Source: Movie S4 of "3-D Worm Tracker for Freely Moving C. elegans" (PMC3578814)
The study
The authors build a tracker with two synchronised cameras at right angles and use it to reconstruct the position and posture of C. elegans moving in a block of gelatin instead of on a flat agar plate.

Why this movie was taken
It is an example of the posture reconstruction. One wild-type (N2) young adult hermaphrodite crawls in 2.5% gelatin in a small cuvette. The movie is a computed volume rendering, not a direct camera image: skeletons from the two transmitted-light views were merged into a 3-D skeleton, and particles were placed along it, with radii measured from a worm on a plate. The gold colour and blue background are display choices, not markers; fine surface ripples may come from the rendering. A motorised stage kept the worm in focus. Recording was at 13 frames/s, but the movie's playback timing is not stated. No clock, scale bar, axes or head mark is visible in the first and last frames; the viewing direction is not stated.

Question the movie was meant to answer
What postures does the worm's body take in three dimensions as it crawls, and how do they change over time?

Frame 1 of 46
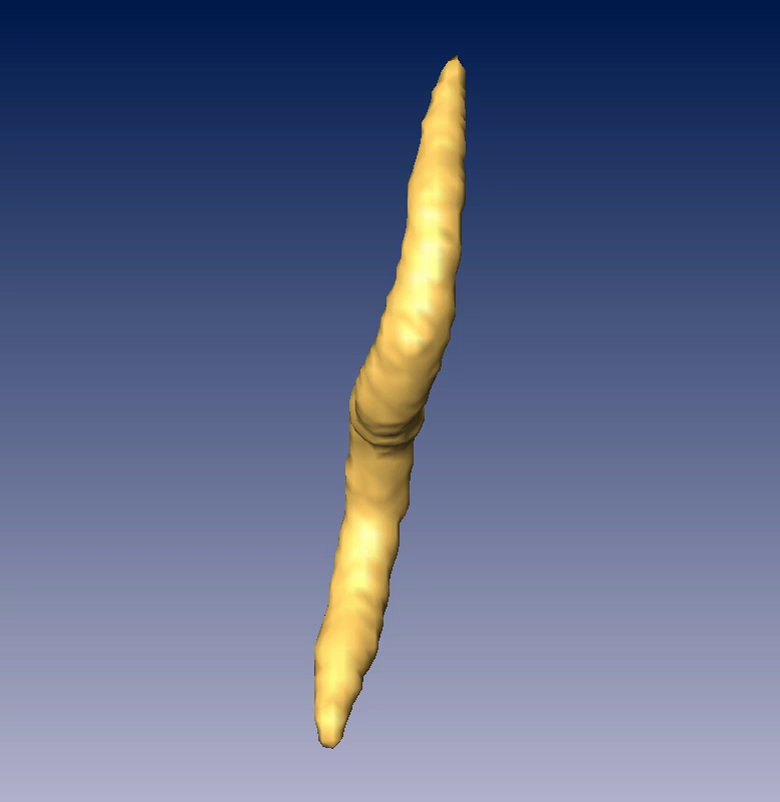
The system is a young adult hermaphrodite *C. elegans* pushing through soft gelatin by bending its body. From other work, its 95 body-wall muscle cells run lengthwise in four quadrants beneath an elastic, pressurised cuticle. Cholinergic motor neurons contract the muscle on one side while GABAergic neurons relax the opposite side, and stretch feedback helps pass each bend along the body. Travelling bends press against the surrounding medium and generate thrust. On agar the worm lies on its side, so its dorsoventral bends stay in one plane. Gelatin supports it all round, and the experiment asks which postures it then adopts and whether bending leaves a single plane.

Here the worm already holds a strong bend near midbody. Its outline is only gently curved, yet one half passes in front of the other at a sharp overlapping edge, and shading changes along both halves, so much of the curvature runs along the line of sight. This alone does not show a non-planar posture: a flat dorsoventral wave seen nearly edge-on would look similar. One end tapers to a finer point and may be the tail, the blunter one the head, but foreshortening makes this uncertain. A single posture cannot reveal the direction of travel.

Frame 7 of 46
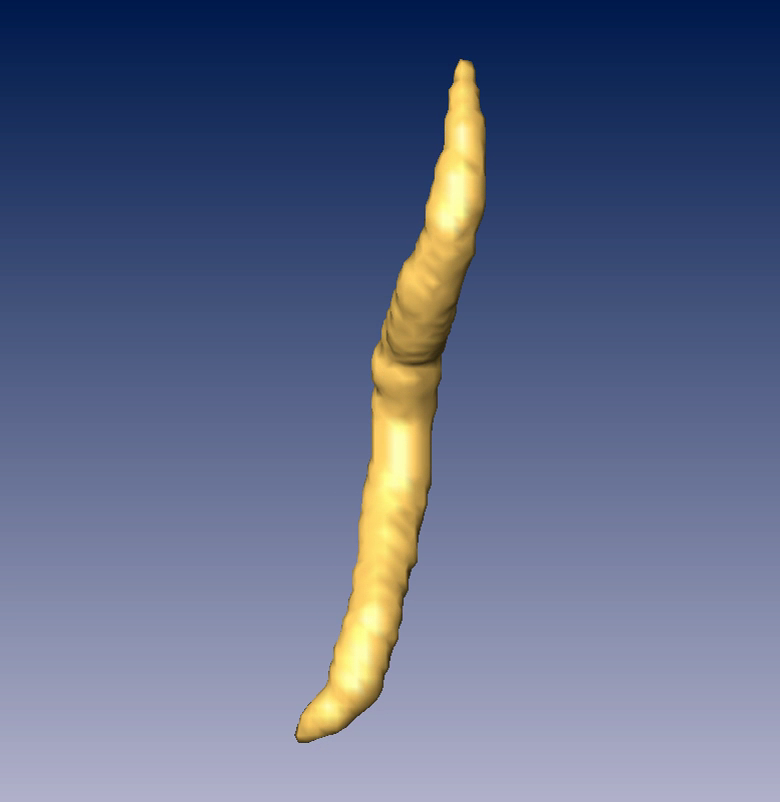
The worm is passing bends along its body from the blunter end toward the finer one. The midbody overlap and the shaded zones on both sides of it have all shifted the same way, by about a tenth of the visible body length, so this is a travelling wave. In forward crawling, waves run head to tail. This supports the earlier guess that the blunt end is the head, although a reversing worm would send waves from its tail. Probably each segment's motor neurons are being recruited as the neighbouring segment bends. If the gel prevents slip, the worm is advancing blunt end first, but no fixed landmark confirms it.

Late in the interval, the presumed head swings sharply sideways, whereas the body wave runs mostly along the line of sight. This is the first hint of bending outside one plane. From other work, head muscles have finer quadrant control than body muscles, allowing lateral movement. Body twist or skeleton error at the tip could also contribute.

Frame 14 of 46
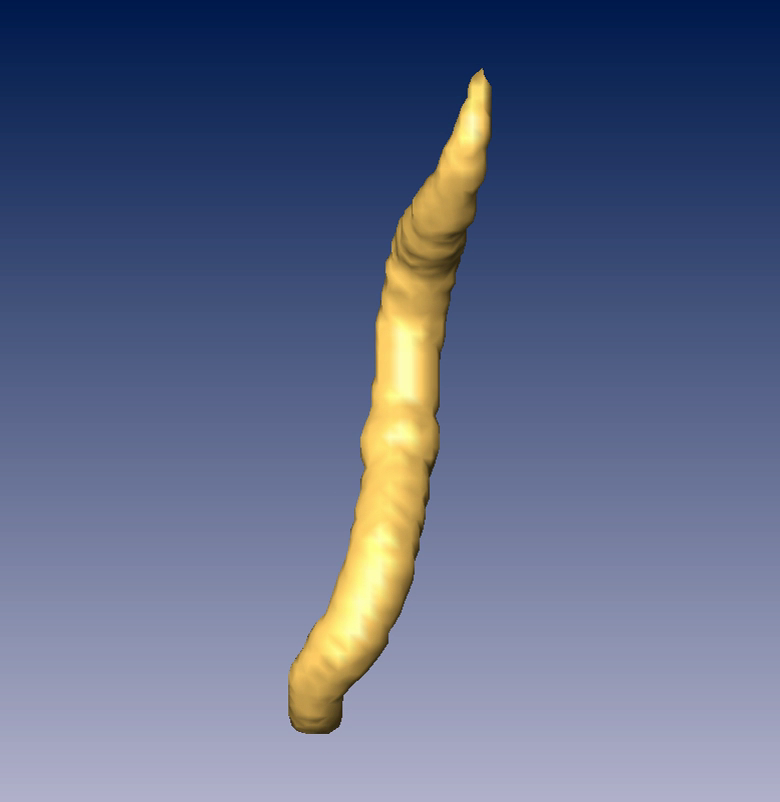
The worm keeps sending its bends toward the finer end, without a visible reversal. The depth bend that crossed midbody has moved another 15% or so of the visible body length and now sits in the rear half, where its sharp overlap has softened into a shaded slope. Its advance is uneven: it lulls at frames 11–13, one of which merely repeats the posture before it, and resumes by frame 14, so the lull need not be a change in motor drive.

The presumed head's sideways swing has passed into the neck as a broad curve, moving back nearly as far as the depth bend. That weakens tip error as its explanation: probably the neck muscles are being recruited in sequence, as in the main wave. Meanwhile the tip has turned back the other way and looks blunt and shaded, so it probably points partly along the line of sight as the next bend starts.

Sideways curvature dominates in front and depth curvature behind, which favours a posture outside one plane, perhaps through a gradual turn of the bending plane. An oblique view of a flat wave is less likely but not excluded.

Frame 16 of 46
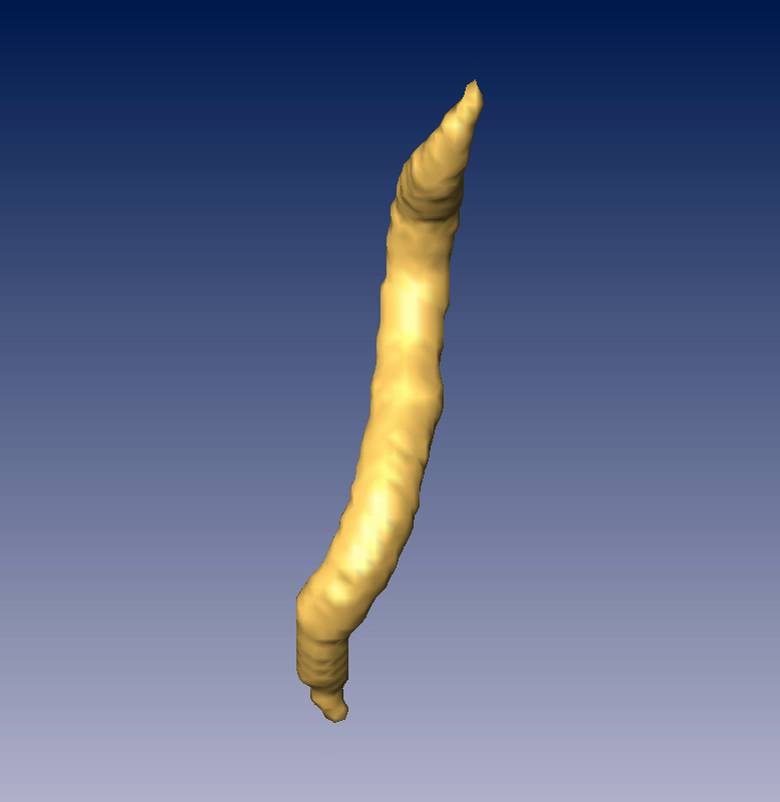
The worm is still sending bends rearward, with the depth bend keeping about its earlier pace, and its leading end is forming a new bend. The rear depth bend has moved another 5% or so of the visible body length, and the sideways bends in neck and head about 8–10%, so the front of the wave is now advancing somewhat faster in this view.

A narrow tip emerges from beyond the shaded, full-width neck, continuing the neck's sideways turn. It was probably hidden because the front pointed along the line of sight. The neck now appears to bend in depth as well as sideways, as if head and neck muscle quadrants were contracting in combination; this adds to the case for a non-planar posture. The abrupt step in width fits overlap, but could be a skeleton error at the tip.

Both ends now taper, so the marked bluntness just before was probably foreshortening. In the opening posture, however, the presumed head was already broader than the other end at the same distance from the tip, which agrees with the wave direction if the worm is crawling forward.

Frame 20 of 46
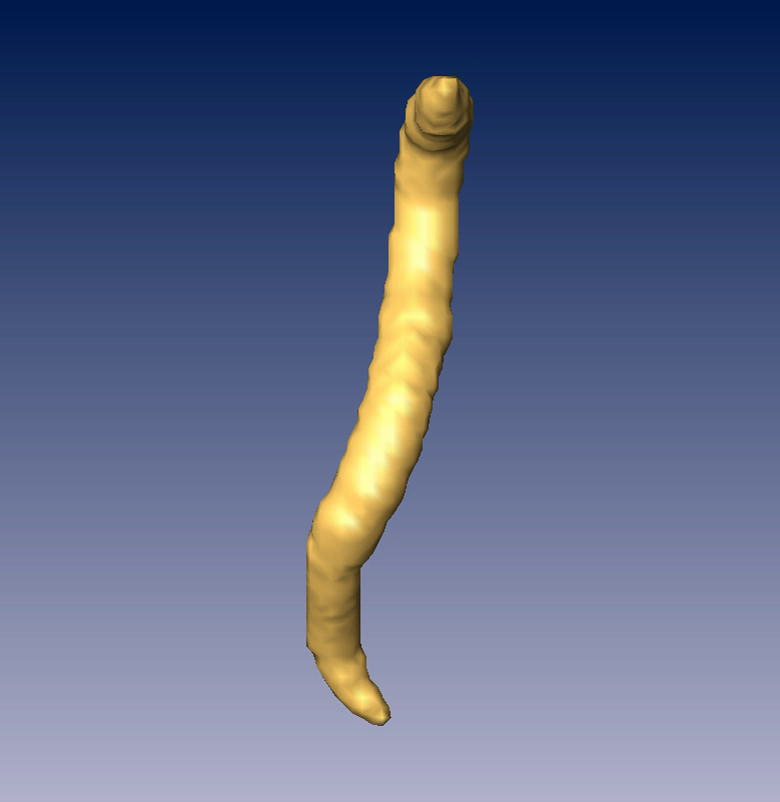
The worm carries its bends into the tail while the leading end starts another turn. The rear depth bend and the neck curve each shift tailward by about a tenth of the visible body length, fitting continued sequential muscle recruitment. As the depth bend reaches the presumed tail, the tip foreshortens progressively. It then loses its sideways lean and ends up almost end-on, in front of the wider body behind it.

The presumed head comes gradually into view and then swings sharply sideways late in the interval, tapering smoothly from the neck. This makes overlap a better explanation than skeleton error for the earlier step in width. Body, neck and head turn sideways in the same sense, yet the neck between them is shaded while the body behind it and the head in front are bright. The neck therefore probably slopes steeply in depth between two segments that lie nearer the image plane; shading reports how steep a slope is, not its sign, so no reversal of slope need be assumed. Head and neck quadrants may be contracting in changing combinations, which favours a non-planar posture, although an oblique flat bend could give somewhat similar shading.

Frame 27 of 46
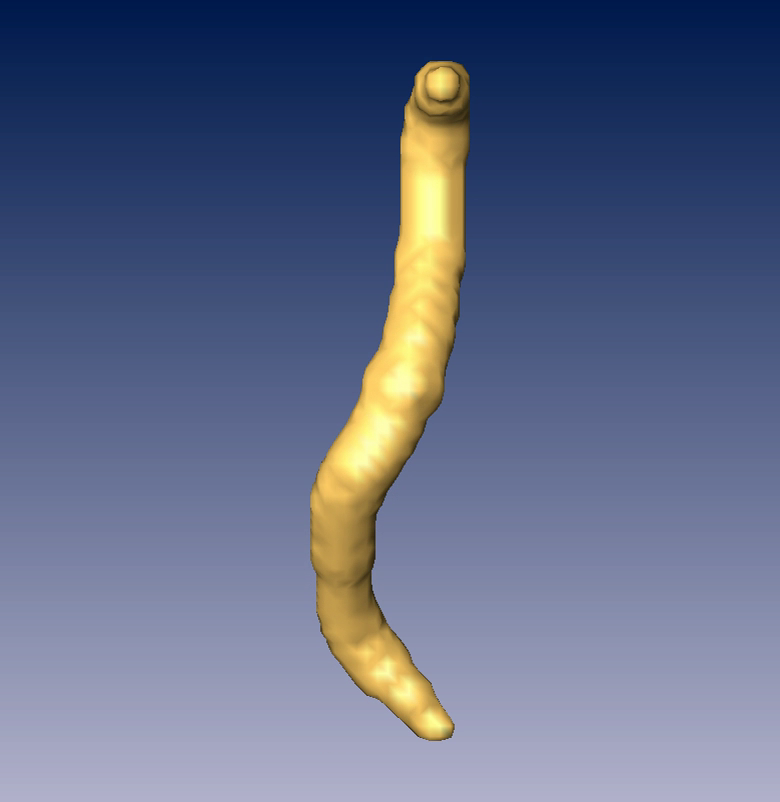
The worm continues head-to-tail propagation in its front half while its tail stays turned into depth. The neck bend shifts tailward by about 7% of the visible body length, and the presumed head reaches farther to the same side, with some wavering, so a longer front segment now joins one broad curve. Probably the head muscles are sustaining this turn while neighbouring segments are recruited behind them. The opposite midbody bend sharpens but hardly advances in this view, perhaps because a changing depth tilt hides its movement.

The tail tip now points almost straight along the line of sight, centred on the wider body behind it. This makes the earlier alternative of an oblique flat wave unlikely: any single plane containing that tail direction would appear edge-on, so the body would project as a nearly straight line, yet its front half curves strongly sideways. Unless the tail skeleton is wrong, different regions are bending in different planes, probably through unequal activity among muscle quadrants or body twist.

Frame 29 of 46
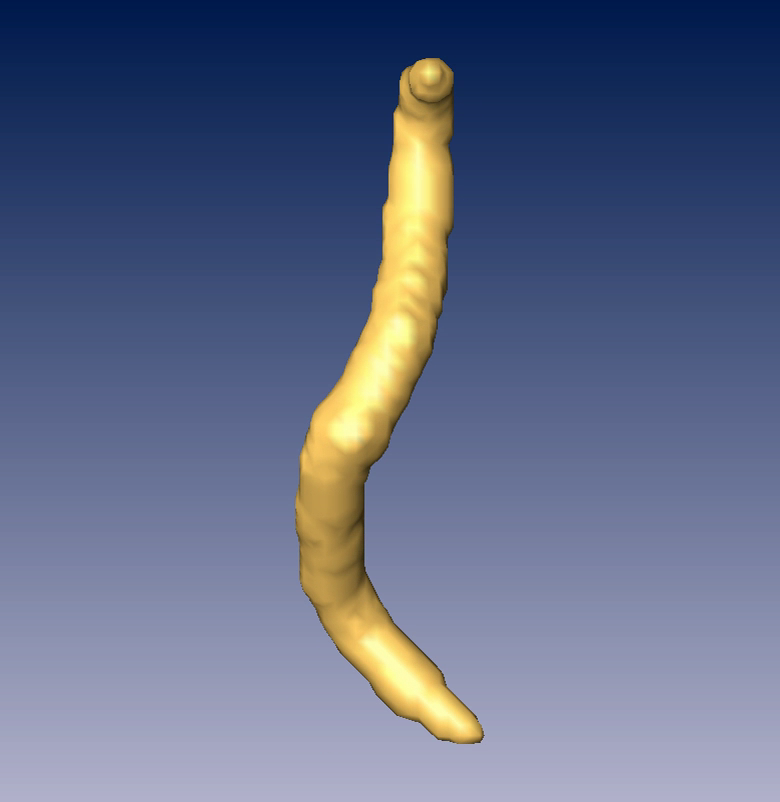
The worm drives its bends tailward faster again: the neck bend shifts by about 7% of the visible body length, as far as it moved over the whole previous, much longer interval, and the opposite midbody bend by about a tenth. The midbody bend therefore catches up after lagging, and the muscle segments are probably still being recruited in one coordinated sequence. Its earlier lack of advance was not a lasting block, although either a real pause or changing depth tilt could explain it. Frame timing explains only part of the change in pace: two of the previous seven frames repeat the posture before them, which still leaves the neck bend moving about twice as far per new posture now.

The rear half, previously almost straight in this view, begins to lean sideways as the midbody curve spreads into it, while the tail tip still points nearly along the line of sight. This continues to support bending in more than one plane, with lateral curvature now travelling beyond the head and neck. The presumed head extends farther to the same side, probably because its muscles are sustaining the turn; no reversal is visible.

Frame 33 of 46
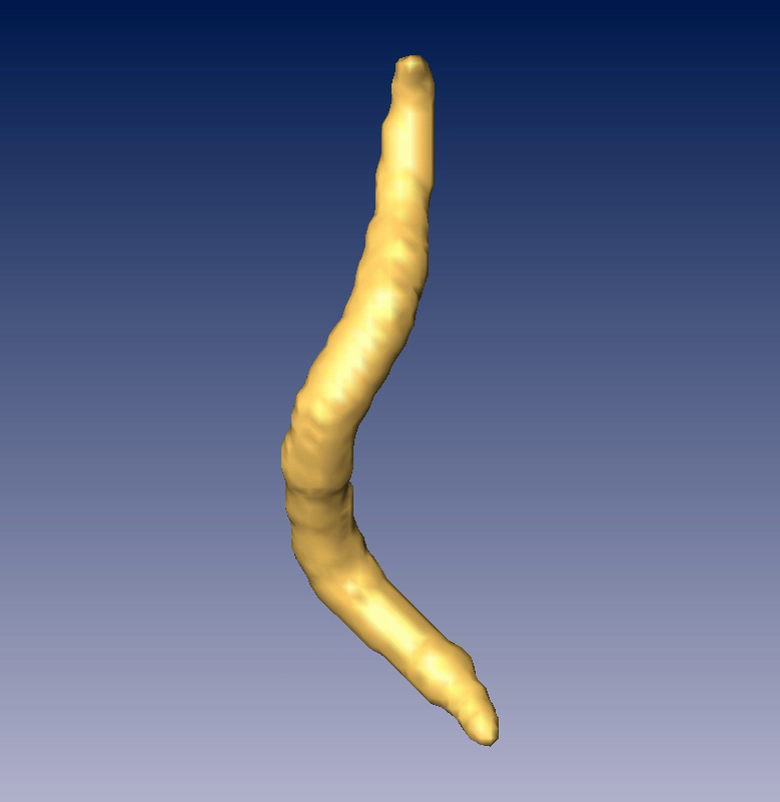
The worm carries its sideways wave farther into the rear half as its presumed head begins the opposite half-cycle. The neck bend and the opposite bend behind it both move tailward by roughly 7% of the visible body length, and the sharp midbody corner relaxes into a smoother curve. A sharp overlapping edge now crosses the shaded part of that curve, so the body there steps in depth as well as turning sideways. The head had kept reaching to one side, but its tip now folds back toward the body's long axis. Probably muscle there is relaxing while the opposing muscle contracts, as the neck behind still holds the earlier bend.

The tail swings largely out of the line of sight: its tip, end-on before, rises clear of the body behind it, although the last part is still blunt and shaded and so keeps some tilt. This fits the depth bend passing off the tail. The earlier edge-on argument therefore does not apply to this posture. The shading and overlap still show depth slope in the sideways-curved part, but that alone leaves non-planarity less certain here; the bending plane may be changing over time.

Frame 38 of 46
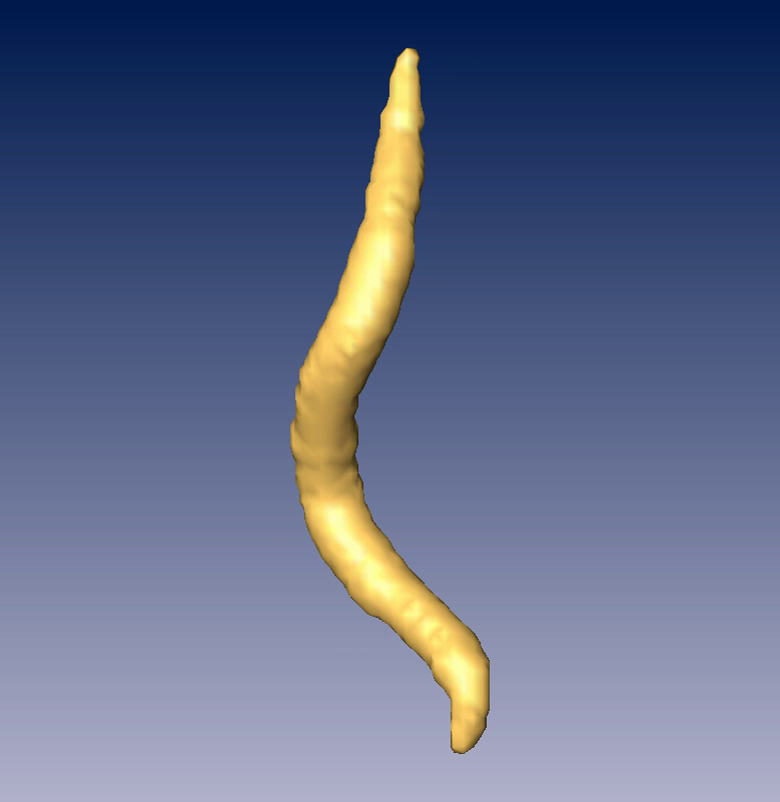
The worm completes the head's switch to the opposite bend while older bends continue toward the tail. The head tip swings progressively from one sideways direction to the other, forming a clear hook just behind it. Probably opposing head muscles now hold this bend, ready for segments behind to follow. The next bend, in the front half, moves tailward by about 5% of the visible body length, and its shaded zone by about 10%. The overlap within that zone fades, so its depth slope becomes gentler. The tail tip now tapers fully in profile, as expected if the earlier depth bend has left it.

Posture again looks non-planar. The two oppositely leaning segments are bright, so probably tilt little in depth, whereas the upright segment between them stays shaded. In a flat oblique wave with these leans, its slope could exceed the steeper of theirs only slightly, by about a quarter. Unequal quadrant activity or body twist could explain the difference, although shading gives slope only indirectly.

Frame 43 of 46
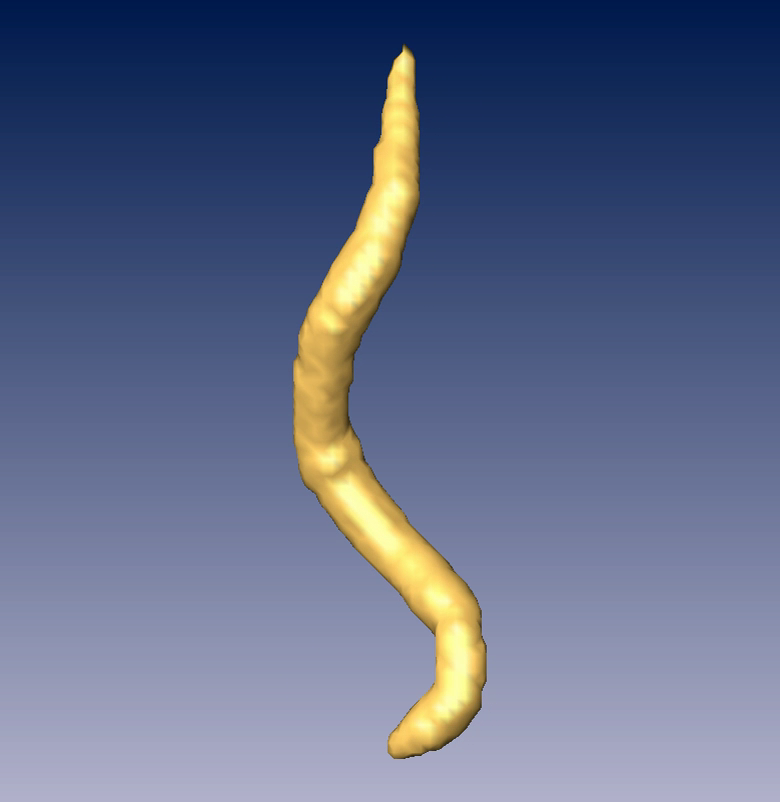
The worm extends the new head bend into the neck while passing the two older sideways bends toward the tail. The presumed head changes little at first, then sweeps steadily farther to the same side, turning the small hook into a deeper, C-shaped curve that now includes the neck. Probably the head muscles on the inner side stay contracted as neck muscles join them. The midbody bend and the bend behind it each move tailward by about 5–7% of the visible body length, fitting one coordinated wave with no visible reversal.

The midbody shading lightens, so its depth slope is probably becoming gentler, but it does not vanish. The neck now runs nearly parallel to the midbody in this view, yet is brighter. In a flat wave, parallel segments would share the same depth slope, so this strengthens the non-planar reading. Small steps in the rendered surface limit how far shading can be trusted.

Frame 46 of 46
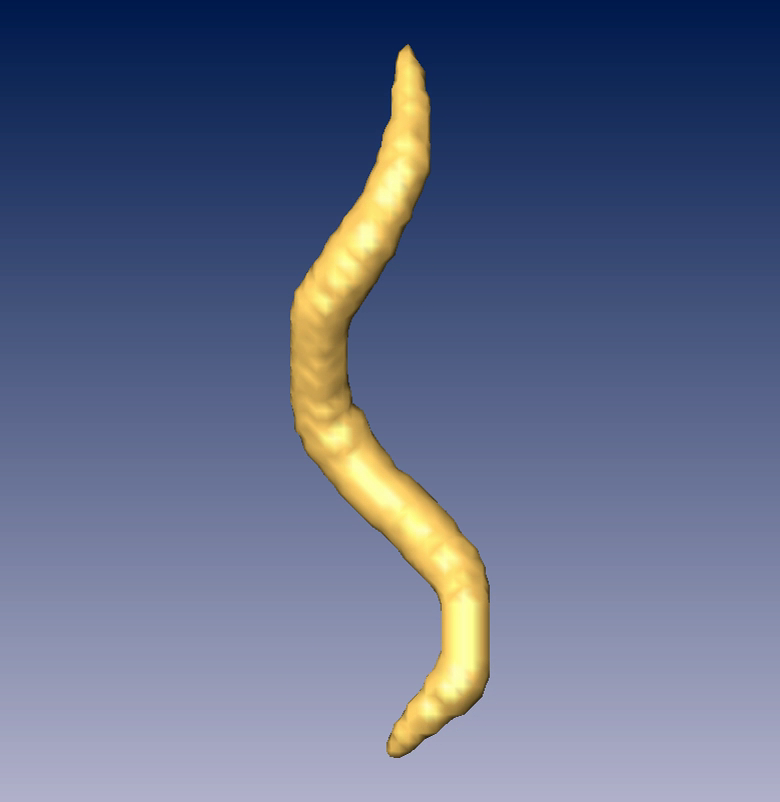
The worm carries its sideways wave through to the tail while the front of its head begins to uncurl. The neck and midbody bends shift tailward by about 4–7% of the visible body length, mostly late in the interval, as expected from sequential muscle recruitment. The tail, previously almost straight, now curves gently as the oldest sideways bend reaches it. In front, the neck holds its turn, but the head tip swings slightly, by about 10°, back toward the body axis. Probably its contracted muscles are starting to relax before the next half-cycle, although a change in depth tilt could contribute.

The neck and midbody stay parallel to within about 5° in this view, yet the midbody remains as shaded as before and the neck bright. The earlier evidence for a non-planar posture therefore persists as the wave moves on. Because the shaded zone has travelled with the sideways bend, the depth slope is probably part of the propagated wave, with uneven quadrant activity or body twist as possible causes.

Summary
The worm moves by contracting body-wall muscle on one side while the opposing muscle relaxes, and by passing each bend to neighbouring segments. From other work, motor neurons and stretch feedback coordinate this, and the bends press on the gel for thrust. Playback timing is unstated and ten of the 46 frames repeat the posture before them, so times are frame numbers.

At frame 1 the worm held a strong midbody bend, mostly in depth. By frame 16 this bend had reached the rear half, and from about frame 20 to 29 the tail pointed almost along the line of sight. A first sideways bend, begun at the presumed head before frame 7, reached midbody by about frames 24–27 and was close to the tail by frame 46. A second, opposite bend, begun around frames 14–16 with a steep depth slope, neared midbody by frame 38 and passed into the rear half by frame 46. The head turned to one side until about frame 31, switched to the opposite bend by frame 38, reached its extreme at about frame 42 and began to uncurl by frame 46. Extremes on the same side at frames 7 and 42 make one full head cycle, or 27 postures once repeats are removed. If each posture is one recorded frame, a cycle took about 2 s, close to the 0.47 Hz typical of forward crawling on agar (PMC7986531); this is a guess about timing. No reversal was visible. Head identity rests on wave direction, assuming forward crawling, and on that end's blunter taper; actual advance through the gel cannot be seen.

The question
The movie partly answers it. The worm takes sinuous postures that change as bends travel from presumed head to tail, and some of them leave a single plane. Frame 27 is the strongest evidence: the tail lies nearly along the line of sight while the front curves sideways, which a flat body could not do. Frames 38, 43 and 46 support this less directly, because shading indicates differing depth slopes; at 43 and 46, neck and midbody run parallel yet differ in shading. Frame 1 alone could be a flat wave. Across frames 1–46, curvature shifts from mostly depth to mostly sideways, and the visible body length, shortest at frames 16–22 (about 82% of the maximum), is longest at frame 46. One viewpoint and one worm leave the amount of non-planarity and its frequency unknown, and skeleton error remains possible.

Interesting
1. The worm's newer bends are mainly sideways, while the oldest one ran in depth (frames 1–27). The head may set a new bending plane that the body inherits, or the body may roll or twist; swimming worms are known to turn their plane of undulation (PMC6040744). I am fairly confident of the change but not of its cause. Tracking the vulva while imaging calcium in all four muscle quadrants would separate these.

2. The worm's shaded depth slope travels with the second sideways bend (frames 14–46), staying within about 7% of the visible body length of it, so the out-of-plane component may propagate with the wave. Confidence is moderate, since shading is indirect. Maps of curvature and torsion along the 3-D skeleton could test this; disrupting stretch sensing could then test whether feedback carries it.

3. The midbody bend hardly advanced over frames 20–27, then moved quickly by frame 29. This could reflect variable motor drive or gel resistance. Repeated frames explain only part of it; depth tilt could mimic the rest, and the tail was unfolding toward the image plane soon after, so confidence is low. Timestamped arc-length measurements in gels of different stiffness would help.

